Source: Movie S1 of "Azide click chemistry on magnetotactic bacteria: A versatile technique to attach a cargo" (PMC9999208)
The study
The authors grow the magnetotactic bacterium Magnetospirillum gryphiswaldense (MSR-1), which makes chains of intracellular magnetic particles (magnetosomes), with the modified amino acid 3-azido-D-alanine, meant to place azide groups in the cell wall for click chemistry. They test how different doses affect the growth, shape and magnetic properties of the cells.

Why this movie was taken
It shows live cells from the lowest of the doses. The caption says 0.005 mM, whereas the paper's text gives 0.009 mM; nothing in the frames confirms the dose. Transmitted-light, greyscale, single panel, no fluorescent marker. Filmed on a custom microscope with magnetic coils, probably with a 40× water-immersion objective. Once the field is switched on, a ±3.5 mT field is applied along the vertical (y) axis of the image and reversed every 2 s. Frame rate, scale and the moment the field is switched on are not given, and no clock or scale bar is visible. The pale round area at the right is not identified by the paper.

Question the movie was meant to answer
How do cells grown with this dose behave, and do they respond to the magnetic field and its reversals?

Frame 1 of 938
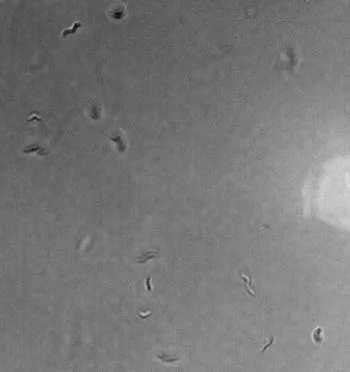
These are Magnetospirillum gryphiswaldense cells, helical bacteria that normally swim with a flagellum at each pole. Inside each magnetic cell, magnetite crystals in membrane vesicles are strung along the cytoskeletal filament MamK, so their moments add up to one dipole roughly along the cell's long axis. A field exerts torque on that dipole and turns the whole cell passively, as it would a compass needle, while the flagella supply the thrust and oxygen sensing normally biases the swimming direction. The azide-bearing D-alanine is meant to enter the peptidoglycan wall through the enzymes that build and remodel it, so too high a dose could disturb cell shape or division. The reversing field will test whether cells grown at this low dose still carry a working dipole and can swim.

At this moment the cells are sparse and share no heading: some lie across the coming field axis, others along it or oblique, as expected if no field is yet aligning them. Several sharply focused cells keep the wavy, short-spiral outline of this species, so their walls have not grossly lost shape. The blurred, stubbier ones are probably tilted or at other depths. The magnetosomes are not resolved, and one frame cannot show motility.

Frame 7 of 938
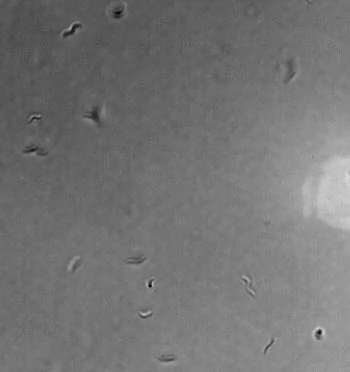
Some of these azide-grown cells are swimming under their own power, so at least part of the population kept working flagella and the ion-driven motors that turn them. Four cells advance steadily: one travels diagonally until it overlaps a near-stationary neighbour, though the two may lie at different depths. A pale, defocused cell covers about one body length roughly along its own axis. Their headings differ while neighbours stay put, which argues against bulk flow. One swimmer's body tilts back and forth as it advances, probably the wobble of a helical body counter-rotating against its flagella.

Most other cells hold their place and may be stuck to the glass or simply not swimming. Two of these shorten in outline without travelling, probably by tipping or rolling, with one end perhaps attached.

Cells still lie across the field axis and swimmers share no heading, so there is no sign yet of magnetic torque aligning them.

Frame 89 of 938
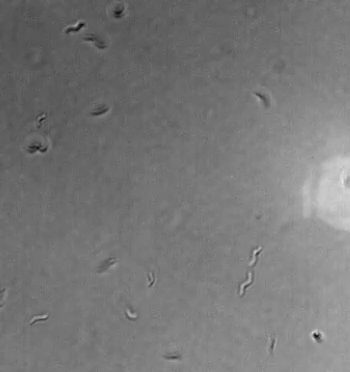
The swimming cells still go their own ways, pushed by flagella without a shared direction. One helical cell runs steadily from the upper right past the pale area, mostly along the coming field axis, then veers gently toward a nearly stationary neighbour. Another crosses the upper left on a nearly perpendicular course, faster. At lower left, what appears to be one cell shuttles back and forth along its own axis, probably because its flagellar motors switch direction. In other work this species reverses without turning its body around, unlike the U-turn expected when a field flips a dipole.

Several non-travelling cells are not inert. One swings gradually through roughly a quarter turn, away from the field axis, while others rock or tip, probably because they are partly attached and driven by their flagella; Brownian motion may contribute. These pivots are not coordinated, so they show no field response. The field may still be off, and the magnetosome chains remain untested.

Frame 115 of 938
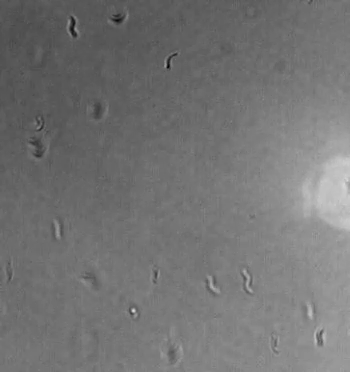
The field has almost certainly come on, and these azide-grown cells respond: magnetic torque on their magnetosome chains is turning their bodies toward the field axis. Cells that kept their orientation through the first half of this interval then swing round almost together. The cell at upper left and the two blurred ones below it pivot in place toward the axis and stay there, as does one at the bottom edge. Flow or uncoordinated flagellar rocking would not explain such a synchronous, shared alignment.

The two overlapping cells at lower right separate and finish nearly parallel to the axis, and a swimmer at upper left turns more gradually. Such lags probably reflect differences in chain moment, starting angle, drag or attachment. One cell at the top stays across the axis and a blurred one at lower left remains oblique, so they may be weakly magnetic or held.

Several cells I called possibly stuck must therefore be free to pivot. A pale cell keeps travelling as it aligns, so thrust persists. Polarity awaits a reversal.

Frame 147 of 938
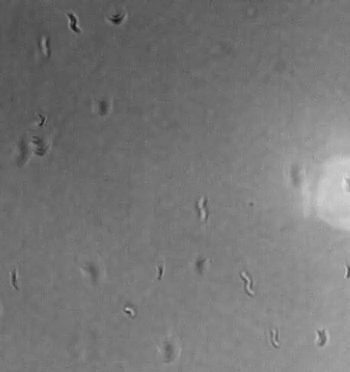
With the magnetosome chains holding them along the field axis, the azide-grown cells that swim now all travel the same way along it. This goes beyond passive alignment, because torque fixes the axis but cannot by itself choose a direction along it. At least six cells at different depths head toward the top edge, including newcomers from the bottom and left, and none turns back. This suggests they share a magnetic polarity, with the same pole leading; an oxygen gradient could also bias them. One small speck creeps the same way, but far less than the swimmers, so drift is at most a minor contribution.

Flagella supply the thrust: the lower-right swimmer's helical outline changes phase as it advances, as expected if its body rolls, while its aligned neighbour keeps nearly the same outline and place, probably stuck or not swimming. The blurred lower-left cell, previously oblique, settles nearer the axis, so its response was slow rather than absent. No reversal is evident yet.

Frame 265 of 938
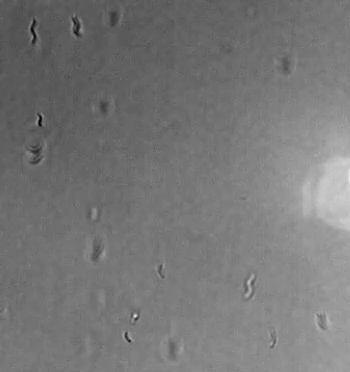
The magnetosome chains still hold the azide-grown cells along the field axis, and nearly every free swimmer keeps heading for the top edge. Newcomers join from the bottom and sides, and two fast cells cross most of the field at over twice the pace of slower ones. No swimmer makes a U-turn. A reversal should turn the dipoles around, so probably none has come yet, though the frame rate is unknown.

Two cells nevertheless change direction without turning. One enters at upper right around frame 189, swims against the stream for about three body lengths, then from about frame 213 backs out along nearly the same path, its body on the axis throughout. The blurred lower-left cell does this more slowly, drifting against the stream until about frame 191 and then moving with it. Because their neighbours never falter, these are probably switches of their own flagellar motors rather than a field reversal: torque sets the axis, not the direction of thrust.

The top cell that lay crosswise now appears along the axis, so it was more likely held than non-magnetic. Another cell, lower down, tips almost end-on, probably tethered. The helical lower-right cell stays in place but its tilt crosses the axis, so it can still roll or pivot.

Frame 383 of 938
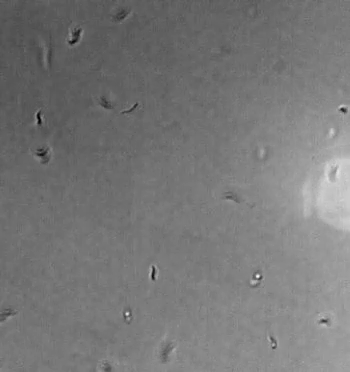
The field has now reversed: the azide-grown cells turn around and their swimming reverses with them. Until about frame 297 most lie along the axis. Around 301–307 many are caught crosswise or end-on, including the helical lower-right cell, and by about 313 most are back on the axis. Afterwards at least five swimmers, at the top right, upper centre and lower left, travel toward the bottom edge, opposite to before. An oxygen gradient would not flip so quickly, so this favours shared magnetic polarity as the cause of the earlier stream.

One pale cell on the left swims toward the top instead. It may have opposite polarity or reversed flagellar motors. A pale cell at upper right shows that the motors alone can do this: after running down with the stream it stalls near frame 359, then backs up about three body lengths along the axis, starting some 20 frames before any neighbour turns.

Now many cells are mid-turn again, almost together: two swimmers lie crosswise, and the helical cell looks nearly end-on, probably tipping through depth. This is probably the second reversal. An exactly opposed dipole feels almost no torque until wobble tilts it, which could explain why cells turn with different lags and in different directions.

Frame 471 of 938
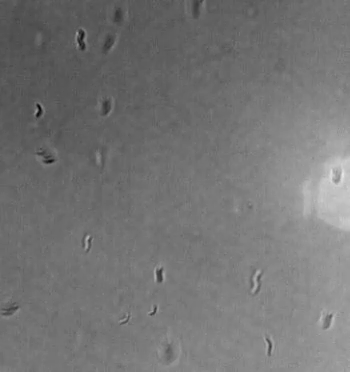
The field is now cycling, and the azide-grown cells follow it: the turn caught last time was the second reversal, and another comes near frame 455. Between them the magnetosome chains bring most cells back onto the axis by frame 398, and at least five swimmers run toward the top edge, restoring the original stream. Recovering that heading supports shared magnetic polarity, with each chain keeping its moment while the body turns. Mid-turns near 303, 381 and 455 are almost evenly spaced, as expected for a regular switch; if each phase lasts 2 s, filming runs near 40 frames per second.

The axis is fixed between reversals, but the direction of thrust is not. One sharp helical cell at upper centre reverses near frames 403, 419, 430, 440 and 450, running two to five body lengths each time without turning its body. A faint cell to its right climbs with the stream, then backs down from about frame 420. Their neighbours do not turn, so these are most likely flagellar motor switches, roughly every 0.3–0.4 s in the sharp cell, and they put a cell against the stream without any change of magnetic polarity.

In the latest turn, the helical lower-right cell again passes through an end-on view. A swimmer left of centre goes crosswise, then starts back toward the bottom. The blurred left-hand cell changes its slant late, probably because of greater drag or attachment.

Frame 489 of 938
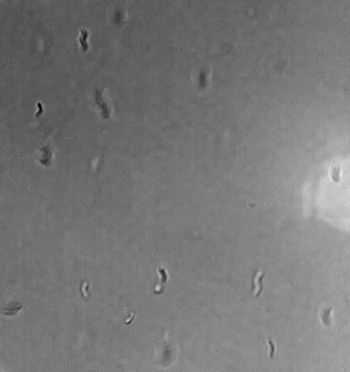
The magnetosome chains have now completed most of the latest turn, and the flagella drive a second stream toward the bottom edge, so the heading follows the field polarity again. A blurred swimmer entering at the top covers about three body lengths, and the one left of centre about two. A third runs down until it overlaps a near-stationary neighbour around frame 483, then by 489 begins to back up along its path; it may be switching its motors, and contact is uncertain.

Other cells go against the stream or respond late. A faint cell left of the pale area climbs steadily along the axis; it had been backing down before the reversal, so the field has turned its body and its flagella still push it opposite to the majority. A pale cell on the left keeps moving toward the top, stalls, shortens, then heads back down. That fits a late magnetic U-turn, though a flagellar motor switch could also do it. The blurred left-hand cell swings closer to the axis without travelling, so its chain is working against greater drag or a tether.

A small cell below centre tips through a near end-on view and creeps toward the top, perhaps still turning or running its motors in reverse. A blurred cell at the lower-left edge, not the one described in earlier notes, stays nearly crosswise, probably held.

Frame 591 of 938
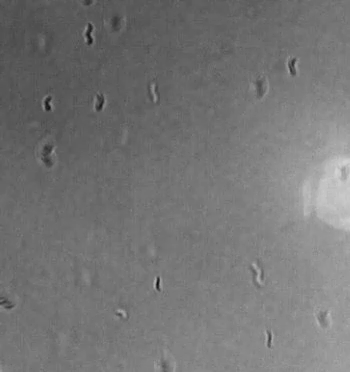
The azide-grown cells go through a fourth reversal between about frames 533 and 543, and individual swimmers can now be followed through it. A blurred cell runs toward the bottom, lies crosswise near 540, then returns toward the top on a course parallel to its first, displaced sideways. This is a true U-turn: the field swings the magnetosome chain round with its cell while the flagella keep pushing, so the cell curves rather than backing up. A second cell at lower right, nearly end-on near 540, then covers about one and a half times that cell's distance toward the top, so the two differ in thrust or drag. Mid-turns remain about 75–80 frames apart, consistent with a regular switch.

Other cells do back up. The swimmer that overlapped its stationary upper-left neighbour retreats along the axis and out at the top by about 510. After the reversal another enters from the top, runs against the stream until about 567, then retreats the same way. Both keep their bodies aligned in a steady field, so their flagellar motors probably switched. A pale helical cell entering from the top near 577 also runs against the stream and keeps going.

The blurred left-hand cell stays put but swings crosswise and realigns by 557, so its tether still allows rotation. The small cell below centre keeps changing tilt after its neighbours settle, probably held and rocked by its flagella.

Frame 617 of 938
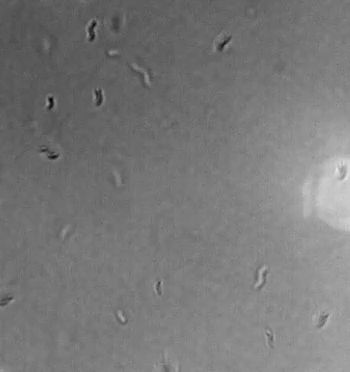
A fifth reversal peaks near frame 608, and the magnetosome chains turn both swimming and stationary azide-grown cells. Before it, most swimmers still head for the top edge. Afterwards, a blurred one at the upper right curves through crosswise and starts back down, as does a faint one at left.

A helical cell left of centre does the opposite: it runs toward the bottom, goes crosswise near 613, then heads back up. Its dipole obeys the field, but its flagella push it toward the other magnetic pole. It may have inherited the opposite polarity or be running with its other end leading, so the population's polarity is shared only by a majority. Another pale cell entering from the top also runs down before the switch and is only oblique by 617, so its turn is late.

Two compact upper-left cells realign by 613, one passing nearly end-on; the blurred left-hand cell below them is still turning, probably because of greater drag or a tether. The helical lower-right cell now swings through crosswise, so its pivot is not always through depth.

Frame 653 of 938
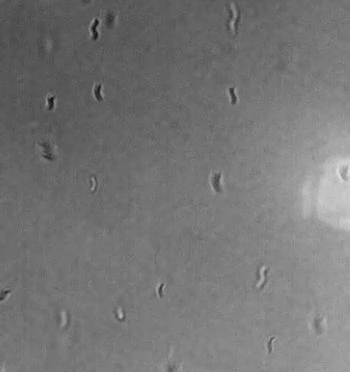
With the field holding its new direction, the azide-grown cells sort into two opposing streams along the axis, so the population carries mixed effective polarity. At least four swimmers run toward the bottom edge, one newcomer from the top at about twice the others' pace, while two pale cells go the other way, which rules out bulk flow.

One of these is the pale helical cell that was late to turn. It swings crosswise around frame 629, then curves up and nearly out of the top, completing a wide U-turn displaced about three body lengths sideways. Its flagella keep pushing while torque on its magnetosome chain slowly wins. It looks longer than most, so rotational drag, which rises steeply with length, could explain the lag; a weaker moment would too.

The blurred left-hand cell settles nearer the axis without travelling, and the lower-right oblique cell aligns by about 641. The lower-left cell stays oblique, still probably held. No sixth reversal is evident yet.

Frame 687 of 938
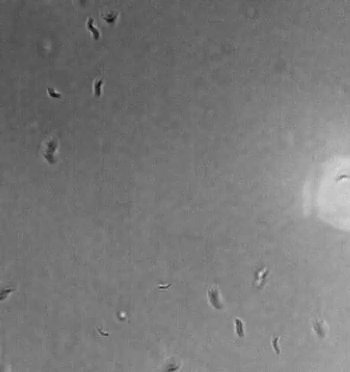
The sixth reversal has probably just begun: torque on the magnetosome chains is taking both swimming and stationary azide-grown cells off the axis. Most hold their alignment through frame 681. By 687 the small cell below centre, one at upper left and one over the pale area lie crosswise, another looks end-on, and the helical lower-right cell is foreshortened. This comes about 79 frames after the fifth reversal, which fits the regular switch.

Until then the flagella kept a stream running toward the bottom edge. The fastest swimmer covers roughly twelve body lengths and overtakes a blurred one that covers about half that, so thrust or drag differs between cells under the same field. The upward-swimming helical cell leaves, and no other swimmer clearly opposes the stream, so opposite polarity looks like a minority trait.

The fast cell is still running down, perhaps because its dipole is nearly antiparallel and feels little torque. The blurred one slows as it tilts, while a faint swimmer at left is already crosswise.

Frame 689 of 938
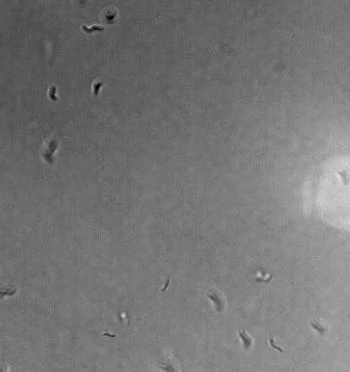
The sixth reversal is under way, and the azide-grown cells are caught at different stages of one turn. Two frames, about 50 ms if filming runs near 40 frames per second, are enough for torque on the magnetosome chain to swing the helical upper-left cell some 60° to crosswise, and the helical lower-right cell also reaches crosswise. They seem to rotate in opposite senses, as expected if each begins almost antiparallel and small tilts decide its direction. Torque is greatest when the dipole lies across the field, so the earlier leaders, the crosswise upper-left cell and the small one below centre, now swing quickly back toward the axis.

The fast swimmer has finally begun to turn: it tilts while its flagella still drive it toward the bottom edge, now with a sideways component, the start of a curved U-turn. The faint swimmer at lower left moves sideways while crosswise. The lower-left oblique cell barely changes, still probably held.

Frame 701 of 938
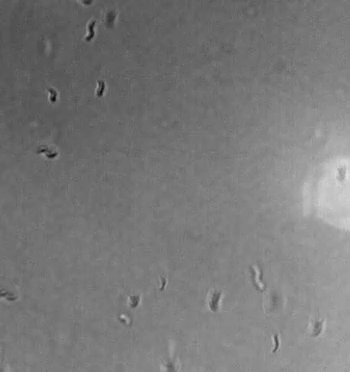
The sixth reversal is largely complete: within 12 frames, probably about 0.3 s, torque on the magnetosome chains has brought most azide-grown cells back onto the axis, and the swimmers have begun returning toward the top edge. The fast swimmer passes crosswise around 691–693, shifts sideways by about one and a half body lengths, then climbs and blurs, probably because its U-turn also carries it through depth. The faint lower-left swimmer also curves upward, passing over a stationary cell. In both, the flagella keep pushing while the body turns.

Turning does not require travel. The blurred cell right of centre, which swam steadily toward the bottom until this reversal, swings from oblique through crosswise at 693 and back onto the axis by 701 almost without leaving its place. It was swimming freely a moment ago, so a tether is unlikely; its flagella have probably paused or are changing direction. The helical lower-right cell, crosswise at 689, is nearly aligned within four frames, whereas the blurred left-hand cell only reaches crosswise by about 697–701, a repeat of its earlier lag. The lower-left cell remains crosswise, probably held.

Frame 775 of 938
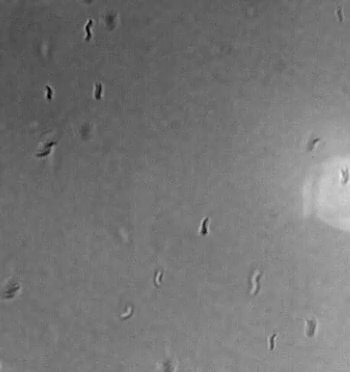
Between the sixth and seventh reversals the field holds steady, and two azide-grown cells change swimming direction without turning their bodies. The blurred cell right of centre moves toward the bottom edge until about frame 729, then backs up along nearly the same line and keeps climbing through 763. The fast swimmer climbs to the upper right, stops near 747 and backs down along the axis. With neighbours still streaming toward the top, these are most likely flagellar motor switches.

The seventh turn is caught near frame 763, about 74 frames after the sixth. Upper-left cells lie crosswise or nearly end-on, and the helical lower-right cell is crosswise; by 775 torque on their magnetosome chains has realigned them. The fast swimmer curves through crosswise near 769 and starts up again, a U-turn begun with its motors already reversed. The cell right of centre stalls, passes end-on near 769–771, probably turning through depth, and is aligned again by 775. A dim swimmer that had been climbing appears to curve over a stationary upper-left cell and start back down. The blurred left-hand cell lags again, still strongly oblique. The lower-left cell changes slant, so it is probably restrained rather than rigidly fixed.

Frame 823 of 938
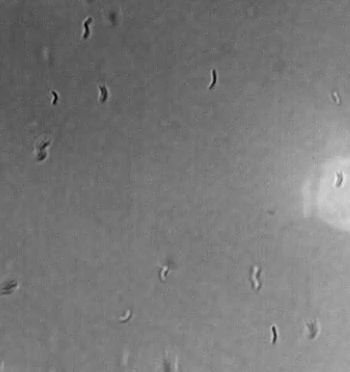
After the seventh reversal the field holds steady, and the magnetosome chains keep nearly all the azide-grown cells near the axis while their flagella drive opposing streams. Three blurred swimmers at left and one at upper right head toward the bottom edge, the majority direction in this phase. Two cells climb instead. The sharp cell right of centre covers about seven body lengths in a nearly straight line, its helical curve changing phase as the body presumably rolls. It was also climbing before the reversal, so a fixed opposite polarity cannot explain it: if torque turned its body round in the end-on view, its motors must have reversed as well. The fast cell by the pale area climbs at about twice that speed and leaves at the top right; it had switched its motors before the field changed, so it still runs opposite to the majority. In other work, this species includes cells with a set magnetic polarity and others that swim either way along the axis (PMC13154873).

One downward swimmer veers diagonally from about frame 799, its blurred body apparently more crosswise, yet its speed barely changes. Neighbours stay aligned, so this is not a reversal; its chain may be weak, or a nearby surface may be deflecting it.

The blurred left-hand cell finishes its late turn by about 799–807. The lower-left cell stays oblique. No eighth reversal is visible yet, as the regular timing predicts.

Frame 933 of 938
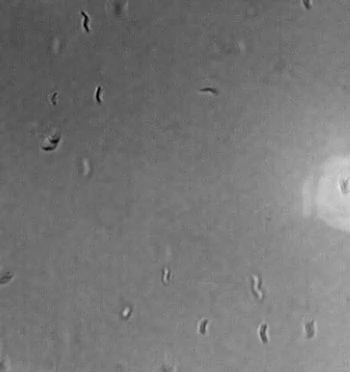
The eighth and ninth reversals, caught near frames 841 and 917, still turn most azide-grown cells, so their magnetosome chains keep working after repeated flips. One upper-right swimmer runs down, lies crosswise at 841 and climbs out at the top edge by 915; a cell there at 933 may be the same one starting back. Motor switching continues too. A blurred lower-centre cell lies crosswise near 839, climbs with the majority until about 863, backs down until 915, then turns with the field and climbs. The sharp cell that climbed against the stream again passes end-on near 841–843 and again resumes climbing, so its thrust must be changing ends if its body flips.

One cell escapes the field. It enters at the left edge near 879 and crosses about nine body lengths by 933, at first oblique, then crosswise while its neighbours align. The ninth reversal does not turn it, and its path keeps bending gently the same way before and after. Its flagella work, but its chain is probably weak or absent; cultures of this species can spontaneously lose the magnetic phenotype (PMC7908775).

A pale left-hand swimmer climbs at a steady pace through the ninth reversal, never seen crosswise or end-on, so it too may be weakly magnetic or turning very late. The blurred left-hand cell lags again, still oblique at 933. Without untreated cells, this shows preserved function, not absence of any dose effect.

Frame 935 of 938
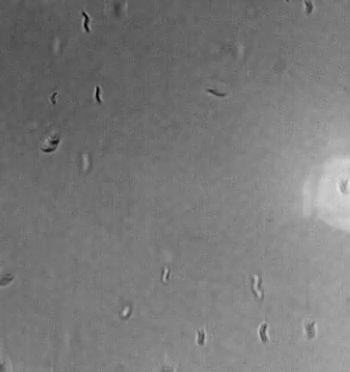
Even after about nine reversals the flagella are still driving these azide-grown cells, and two frames (probably about 50 ms) are enough to show how. The non-aligning cell advances a bit under half a body length along its own axis while its curve flips from one side to the other. That fits roughly a half-turn roll of the helical body, the counter-rotation expected against spinning flagella, although two frames cannot fix the rate. Its slight tilt toward the field axis is no more than wobble could produce, so a weak or absent magnetosome chain remains the best explanation.

The aligned swimmer near the bottom, which had been climbing, now moves about half a body length downward without turning, also changing helical phase; its flagellar motors have probably switched again. The upper-right cell advances slightly downward, supporting the return suspected last time. The pale left-hand swimmer keeps climbing while aligned. It climbed before the ninth reversal as well and never showed a turn, so opposite polarity alone cannot explain it; a weak moment, or a turn that is still delayed, fits better. The blurred left-hand cell is still oblique, and most stationary cells barely change.

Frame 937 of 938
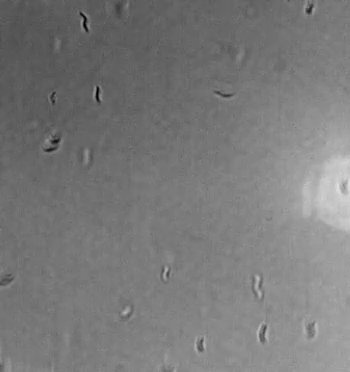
The flagella keep driving the non-aligning azide-grown cell across the field: it advances about a third of a body length along its own axis. Its body also swings slightly further from the field axis, so the earlier tilt toward it was probably wobble rather than magnetic torque, and a weak or absent magnetosome chain remains likely. Its curve deepens on the same side instead of flipping again, so the roll I inferred last time is not a steady half-turn every two frames.

The aligned swimmer near the bottom moves a bit under half a body length downward with a changed outline, while the pale left-hand swimmer still climbs, aligned. The upper-right cell barely advances, so its return is less certain than I suggested. Most stationary cells stay near the axis, and the blurred left-hand and lower-left cells remain oblique. No further reversal is seen or expected this soon after the ninth, so the movie ends with thrust and magnetic alignment both working in most swimmers.

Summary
Each magnetic MSR-1 cell works as a self-propelled compass needle: the field exerts torque on the dipole of its magnetosome chain and turns the whole body, while flagella supply thrust. Up to about frame 100 the cells point and swim in unrelated directions, and some pivot in place. Around frames 101–107 most turn onto the field axis almost together, so the field has almost certainly come on. Swimmers then stream toward the top edge for about 200 frames, so the field is held steady before it starts to cycle. Nine reversals follow, with mid-turns near frames 303, 381, 455, 535, 611, 689, 763, 840 and 917. The mean spacing of about 77 frames implies roughly 38 frames per second if each phase lasts 2 s. At each reversal most aligned cells rotate, and the majority stream switches direction. Many swimmers make curved U-turns because thrust continues during rotation; stationary cells pivot in place. Between reversals about nine swimmers reverse without turning, most likely by switching their flagellar motors, so the field sets the axis but not always the direction along it. Some cells lag, and one late swimmer never aligns.

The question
The movie answers it clearly for behaviour: cells grown with this dose swim, keep a helical outline, align with the field and follow its reversals. Frame 1 against frames 115–265 shows alignment; frames 297–313 show the first reversal; frames 533–557 and 687–701 show U-turns and pivots; frames 913–923 show the response persisting. Opposed streams rule out bulk flow. The response is not universal: some cells are held or slow, one swims crosswise at frames 879–937, and one pale cell passes the ninth reversal without a visible turn. The movie cannot show whether the dose has no effect, because it contains no untreated cells, and it confirms neither the dose nor azide incorporation into the wall.

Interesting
First, a minority swims against the majority (frames 617, 653, 823). Some of these cells have only switched motors: single cells back up without turning near frames 213, 359, 420, 567, 729, 747 and 865, and one reverses five times between 403 and 450. One sharp cell climbs in three successive field phases (frames 729–865), which a fixed polarity cannot explain. I am confident of the backing up, less sure whether any cell has truly opposite polarity. In other work this species mixes cells of set polarity with cells that swim either way (PMC13154873). Long single-cell tracking in a constant field with controlled oxygen, plus labelled flagella, would separate the two.

Second, one motile cell crosses the field without aligning, straight through the ninth reversal (frames 879–937). It may lack a working chain, through spontaneous magnetosome loss or uneven inheritance at division. I am fairly sure that the field does not steer it, unsure why. Correlative electron microscopy, and the frequency of such cells across doses, would test this.

Third, the blurred left-hand cell lags repeatedly (frames 617, 701, 775, 933) while neighbours finish turning. The repeatability is convincing; the cause could be a tether, surface drag, cell length or a weak moment. Measuring turning time against field strength, cell length and height above the glass, then imaging the chains, could distinguish these.

